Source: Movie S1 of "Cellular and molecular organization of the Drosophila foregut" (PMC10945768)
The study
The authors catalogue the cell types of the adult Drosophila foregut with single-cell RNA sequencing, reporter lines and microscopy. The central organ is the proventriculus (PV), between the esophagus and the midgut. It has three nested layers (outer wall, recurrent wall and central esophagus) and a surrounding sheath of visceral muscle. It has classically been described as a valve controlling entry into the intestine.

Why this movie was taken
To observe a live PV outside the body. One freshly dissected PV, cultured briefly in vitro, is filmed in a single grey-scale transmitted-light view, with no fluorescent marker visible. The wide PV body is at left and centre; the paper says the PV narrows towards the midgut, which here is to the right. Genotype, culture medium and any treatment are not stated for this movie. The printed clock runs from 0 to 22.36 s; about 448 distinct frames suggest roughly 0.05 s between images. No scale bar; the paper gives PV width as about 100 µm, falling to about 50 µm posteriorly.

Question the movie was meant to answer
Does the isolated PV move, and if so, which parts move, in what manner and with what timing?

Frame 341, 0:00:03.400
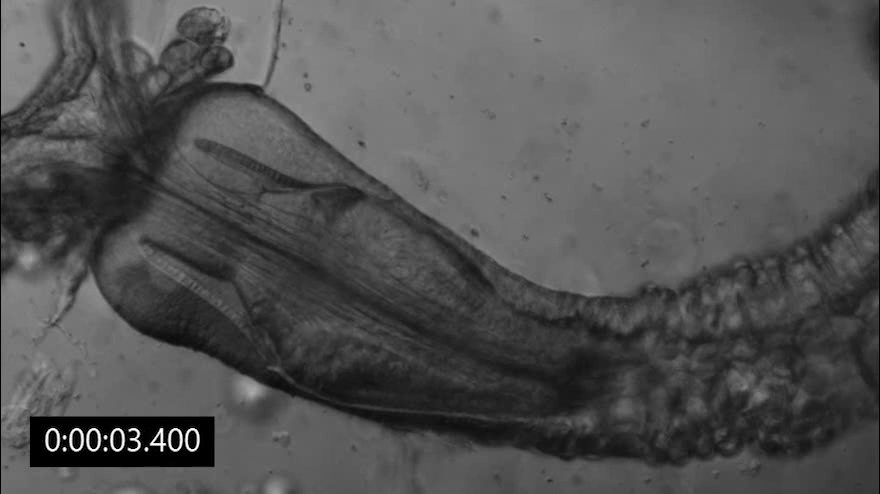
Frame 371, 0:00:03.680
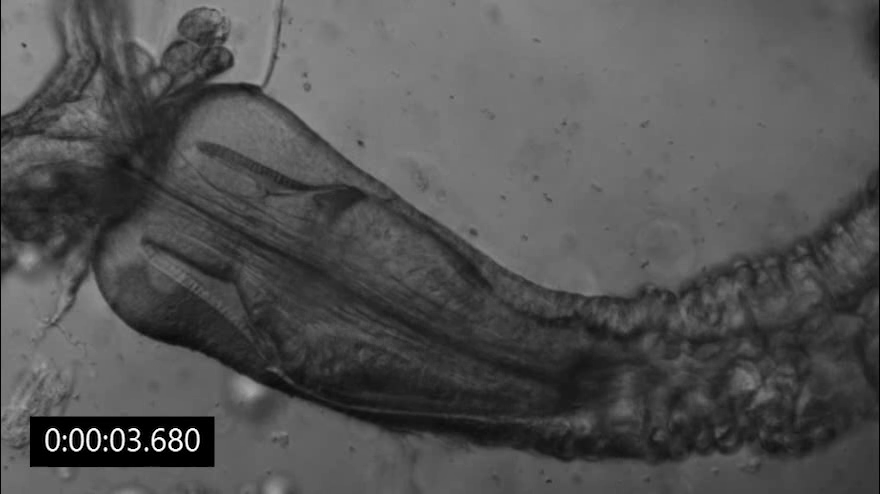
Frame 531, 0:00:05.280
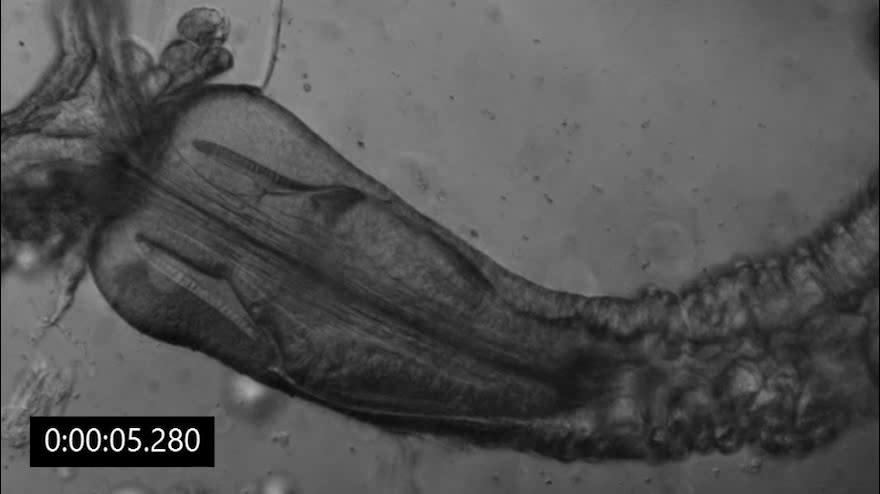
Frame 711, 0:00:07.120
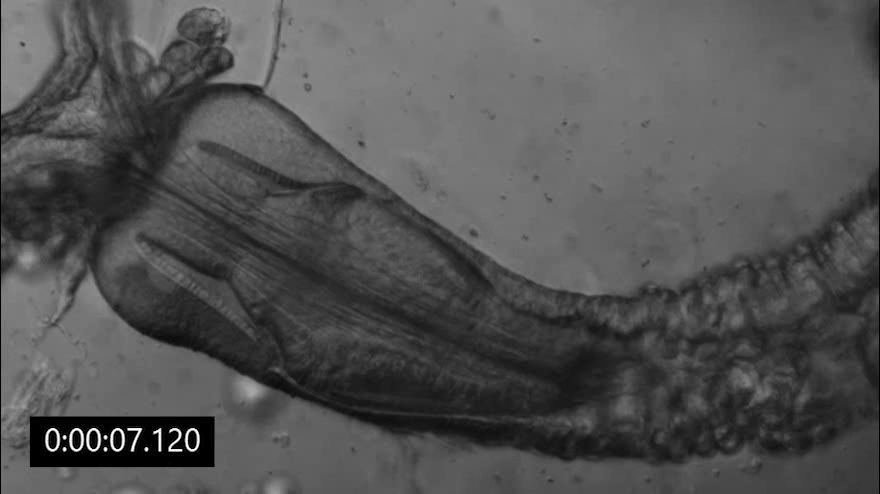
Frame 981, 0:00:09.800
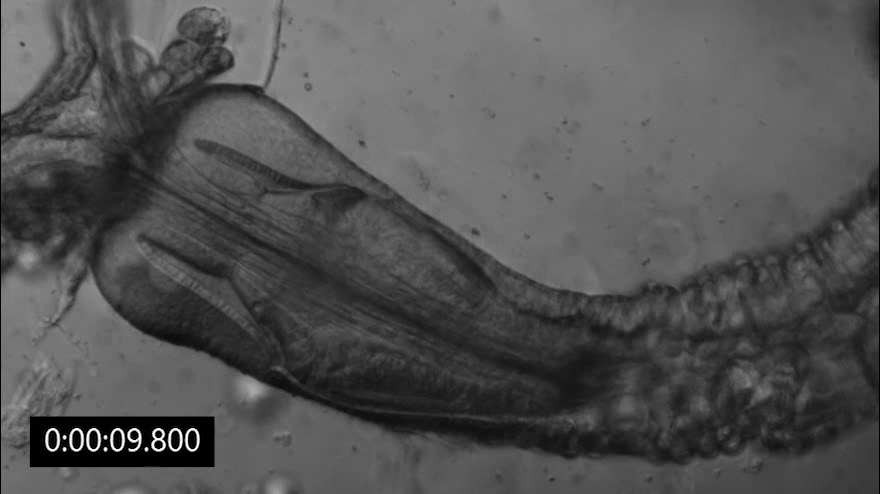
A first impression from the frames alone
One-sided pulls may pass from one side of the circular fold to the other, in either direction. In two episodes a pull on one side is followed by a weaker response on the other. The kinked fold is pulled from about 3.1 s and held at about 3.5 s. As it releases, the epithelium behind the opposite fold moves toward the esophagus and its wedge thins by about 4.2 s. The reverse order follows the strongest pull: the opposite fold peaks near 17.25 s, then at 17.68-17.88 s the kinked side is displaced, its small bulge has gone and the epithelium behind it is rumpled, as in its own pulls at 3.4 and 13.4 s. The summary treats the pulls as single-sided, so the second response near 17.7 s was not counted. I infer a contraction spreading slowly around the ring, or two sectors that take turns. Known: visceral muscle can conduct between fibres. Two cases in one optical section leave tilt or rolling of the organ as a real alternative.

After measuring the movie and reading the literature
One-sided gut-valve pulls rarely cross over
In one isolated fly proventriculus, four strong tugs each moved the inner wall on one side, but a clear delayed tug on the other side followed only one of the four, so the film does not show contraction passing around the ring.

What cannot be decided comes first: this film has no muscle signal and one optical plane, so the cause of any pull is untested. The timing test that could be run went against the proposed crossing.

The proventriculus wraps two folded layers around the esophagus. The reader proposed that a pull on one side of its fold is followed by a weaker pull opposite, in either direction.

I tracked the epithelium behind each fold and removed drift and shared movement. Four of four strong pulls are one-sided: lower at 3.52 and 13.16 s, upper at 6.96 and 17.24 s, each 8-15 pixels anteriorly, while walls move about 1-2. The opposite epithelium shifts posteriorly at the same time, by up to 5.4 pixels.

A clear delayed opposite response follows one of the four. After 3.52 s the upper side moves -3.5 pixels at 4.28 s, and its dark wedge shrinks from about 858 to 722 pixels, nearly as in its own pulls. One such event would fall after a lower pull by chance about 12% of the time, and sharpness changes at 4.4 s permit tilt.

In the reverse case, the kink is displaced at 17.7-17.9 s, but walls and wedge move the same way, similar values occur without a lower pull, the epithelium behind it moves about 1 pixel instead of 14, and its texture hardly resembles its own pulls (0.65-0.69 against 0.62-0.67 at quiet times). One measurement disagrees: with shared movement removed, the kink tip reaches -1.79 pixels at 18.28 s, its lowest value away from its own pulls. Both epithelia are also slightly anterior then, so I read this as recoil, with less than full confidence.

The 13.16 s pull, as strong as the first, gets only -1.4 pixels and no wedge thinning; the 6.96 s pull gets nothing. Lagged correlation is no better than shifted records (p = 0.84).

I favour separate one-sided shortening of longitudinal muscle with passive coupling (55%). Fig. 5 shows suitable fibres. Against it, the esophagus moves posteriorly in ordinary twitches too, and lags the first pull, so converging movement is not proof; esophagus sharpness falls at all four pulls, so tilting of the inner tube remains a real rival.

The passages I read report rhythmic waves, not sides; Figs 1, 3, 5 and 6 show no motion. The nearest paper I opened describes local contractions of longitudinal fibres in infected midgut. What is left as new is small: four one-sided movements in one organ, alternating lower and upper, which chance gives one time in eight.

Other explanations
(1) Tilt or roll, perhaps of the inner tube alone. For: opposite movement at zero lag, esophagus sharpness falls at all four pulls, and sharpness changes in opposite directions at 4.4 s, the only confirmed delayed case. Against: walls move about 1-2 px while the pulled epithelium moves 8-15; tissue mounted in agarose. One plane cannot exclude it. 20% as main cause.
(2) Contraction conducted from side to side with a delay. For: episode 1 (about 0.8 s) and the kink-tip value at 18.28 s. Against: the equally strong 13.16 s pull gets -1.4 px and no thinning, the 6.96 s pull gets nothing, p = 0.84. 10%.
(3) Sectors taking turns over seconds. For: order lower, upper, lower, upper. Against: four events, a 1-in-8 chance of perfect alternation, uneven intervals of 3.4, 6.2 and 4.1 s. 10%.
(4) Tracking or compression artefact. Against: three references agree, wedge area is an independent measure, match quality about 0.77 or better. Below 5% for the strong pulls; higher for 1-2 px differences, where compression and imperfect removal of shared movement matter.

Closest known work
NEAREST OPENED: PMC6138423 (passages). Drosophila midgut longitudinal fibres contract locally and not all at the same time ('spasms') after ingested bacteria. Same: local longitudinal contraction distinct from peristalsis. Differs: midgut, fixed staining, infection, no timing between sides. Left as new: four timed one-sided movements in the proventriculus of one organ, with simultaneous counter-movement; muscle cause unproven.
PMC10945768 (source, passages): same movie, rhythmic waves; no sides in what was read.
PMC2933646 (passages): larval midgut junction peristalsis, about 10.7 contractions per minute; no comparison of sides seen.
PMC9578704 (passages): explant culture; peristalsis persists unless suppressed.
PMC3429060 (one passage): octopamine-induced rhythmic locust foregut movements.
PMC12954101 (passages): proventriculus called a muscular valve; no movement data seen.
PMC5363830: search listing only, crop contractions.
Nine searches listed no paper on one-sided proventriculus pulls.

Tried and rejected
Dense optical flow was unfinished. Small-window tracking slipped in the shearing epithelium and underestimated pulls; larger templates replaced it. High-frequency texture energy did not separate lower-side episodes, and lower-kink dark area was noisy (quiet 934 +/- 69; 844 px at 17.9 s). Axial movement of the kink tip is a poor marker of lower pulls, because its own pulls show only -2.35 and -1.44 px. Converging esophagus movement was rejected as a specific sign, because ordinary twitches show it too. The claim 'in either direction' was dropped.

